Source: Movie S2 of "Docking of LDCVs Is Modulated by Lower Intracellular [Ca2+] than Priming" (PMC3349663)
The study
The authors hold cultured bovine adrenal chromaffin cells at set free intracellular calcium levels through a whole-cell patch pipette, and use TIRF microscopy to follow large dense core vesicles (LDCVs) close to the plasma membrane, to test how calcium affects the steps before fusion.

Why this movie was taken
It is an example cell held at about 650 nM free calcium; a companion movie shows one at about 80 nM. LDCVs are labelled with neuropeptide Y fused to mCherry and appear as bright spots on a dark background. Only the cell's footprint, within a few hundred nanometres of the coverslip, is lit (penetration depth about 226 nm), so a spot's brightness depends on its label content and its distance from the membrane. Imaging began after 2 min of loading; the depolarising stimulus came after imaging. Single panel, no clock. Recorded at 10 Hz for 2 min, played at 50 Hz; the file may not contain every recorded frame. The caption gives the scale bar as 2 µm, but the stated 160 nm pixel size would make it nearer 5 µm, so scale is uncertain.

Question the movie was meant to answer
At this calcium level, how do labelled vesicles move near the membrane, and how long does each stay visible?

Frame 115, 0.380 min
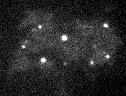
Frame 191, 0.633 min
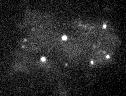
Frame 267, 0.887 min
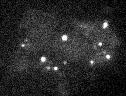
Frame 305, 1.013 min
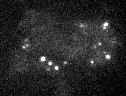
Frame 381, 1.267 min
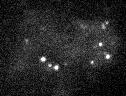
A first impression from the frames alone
Long-held vesicle dims for about 2 s, then releases its cargo as a cloud, without depolarisation. Seen: the vesicle is bright and nearly fixed for about 56 s and is smaller and dimmer at 0.913 min. It collapses into a broad cloud near 0.940 min (full-rate frames described in note 5), and the site is empty at 0.970 min. Known: a sudden loss with a spreading cargo cloud marks exocytosis, and fast fusion usually needs micromolar calcium. Inference: about 650 nM calcium can carry a resident to slow fusion. The dimming may be a slow preparatory state, either a shift in depth or a narrow pore leaking some NPY-mCherry before full opening. The cloud held at least as much signal as the dimmed spot, which favours depth or a very limited leak.

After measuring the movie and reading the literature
Resident vesicle dims, then bursts without a stimulus
In one cell held at moderately raised calcium and not electrically stimulated, one vesicle that had sat at the membrane for about 54 seconds faded by half or more over two seconds and then released its contents as a brief spreading cloud; whether the fading was a change of depth or partial leakage is not settled.

What speaks against the proposed meaning comes first. Of eight comparable fades counted in two movies, only this one was followed by a visible release. There is one fusion, in one cell, and none of the tests that would separate depth from leakage (polarised or two-depth illumination, capacitance, pH-sensitive cargo, unsaturated full-rate images) could be run. Dimming as a preparatory state is therefore not shown.

The observation itself holds. A bright central vesicle sits almost still for about 54 s, then fades between frames 271 and 281 by about two-thirds in clipping-corrected fits, or at least 45% in uncorrected sums, without moving sideways. Eight other fitted positions stay at 0.85-1.11 of their earlier values; one left-hand pair of spots gave conflicting readings. In frame 283 the spot is gone and a broad disc about 10 pixels in sigma is centred on its place. Light outside the cell is unchanged, and this is the strongest broad brightening in the movie, z = 18. By the next decoded frame it has cleared. This is very probably exocytosis without depolarisation, although only one decoded frame shows the cloud.

Such a fusion is not startling. The paper describes cells up to 700 nM as not secreting, but its own averaged capacitance rises slightly there, and later work in mouse cells finds release beginning to deplete pools in this calcium range. A single fusion here and none in one 80 nM cell does not show that calcium caused it.

The fade is best explained by a change of depth, about 55%. The cloud held between 2.6 times (matched apertures) and 5.8 times (fits) the signal of the dimmed spot, so much of the cargo was probably still inside. The lower ratio leaves room for some leakage, because released cargo can itself brighten, and the absence of a halo is a weak test. The implied retreat of about 250 nm is awkward, since a vesicle must touch the membrane to fuse; it would have had to return within 0.4 s or carry the membrane with it.

The paper does not describe the event in the passages read. Its plots for this cell probably contain it: trace 5 stops near mid-recording and ends with an axial excursion of about 180 nm, a match I infer from timing. Its evoked-fusion data, 53 vesicles, already include a minority with large late axial movement. What remains new is one unstimulated fusion with a two-second fade, a new case of a known kind.

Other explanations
(1) Narrow pore leaking NPY-mCherry before full opening, about 22%, or a mixture with depth. For: smooth fade at a fixed position ending in release; the matched-aperture ratio of 2.6 could come from brightening on release of a partly emptied vesicle. Against: the fitted ratio of 5.8 would need large brightening; no standing halo, but that test is weak. 
(2) Two overlapping vesicles, one leaving and one fusing, about 13%. For: large bright spot that narrows. Against: centre moves 0.3 px or less, gradual decline, very bright cloud. 
(3) Chance coincidence of an ordinary dimming with fusion (overlaps with the depth explanation). Rate of non-fusing dimmings is 2 in 13.7 vesicle-min here and 5 in 13.1 in S1, about 0.15-0.4 per vesicle-min, so roughly 0.5-1.3% for a given 2 s window by inference; but one event was chosen after the fact, so this is suggestive only. 
(4) Whole-cell focus change or bleaching: not favoured; eight other positions 0.85-1.11, one ambiguous left spot. Local footprint movement is not excluded. 
(5) Lamp flash, splice or codec for the cloud: excluded. 
(6) Undocking without fusion: rejected by the cloud.

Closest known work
Nearest opened: PMC3349663 (source). Same cell and probably the same trace; evoked fusion after large axial movement in a minority. What is left as new: a single unstimulated fusion in a cell class described as not secreting, and a roughly 2 s fade immediately before it. 
PMC1876815 (opened, passage): same laboratory's fusion criterion with an NPY-mRFP cloud; the passage read mentions no pre-fusion dimming. 
PMC8012061 (opened, passages): mouse chromaffin cells; release before the flash reduces pools above about 0.5-0.8 µM calcium, and synaptotagmin-7 binds near or below 1 µM. Makes fusion near 650 nM unsurprising; population data, no dimming. 
PMC9478610 (opened, passages): insulin granules reported to become more mobile laterally in the last seconds before fusion; related late movement, other cell and axis. 
Not opened, abstract openings only: PMC8631473, PMC10357034.

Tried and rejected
Simple aperture sums alone (clipping; up to 12 saturated pixels), replaced by censored fits, then checked with matched apertures, which lowered the cloud-to-dimmed ratio from 5.8 to about 2.6. Lamp flash and splice. Halo test for a leak: nothing found, weak power. Spot narrowing as proof of content loss: bright residents also look wider. First count of dimmings contained double counts and tracking swaps and is replaced by the deduplicated count. One tracking run failed on S1 and was redone. Broad-brightening search in both movies: no second convincing cloud; its only positive control is this event. Even-numbered file frames were not decoded, so the first reader's full-rate timing could not be checked. Nine literature searches found no paper on dimming before fusion at fixed submicromolar calcium; work outside the open collection was not reachable.

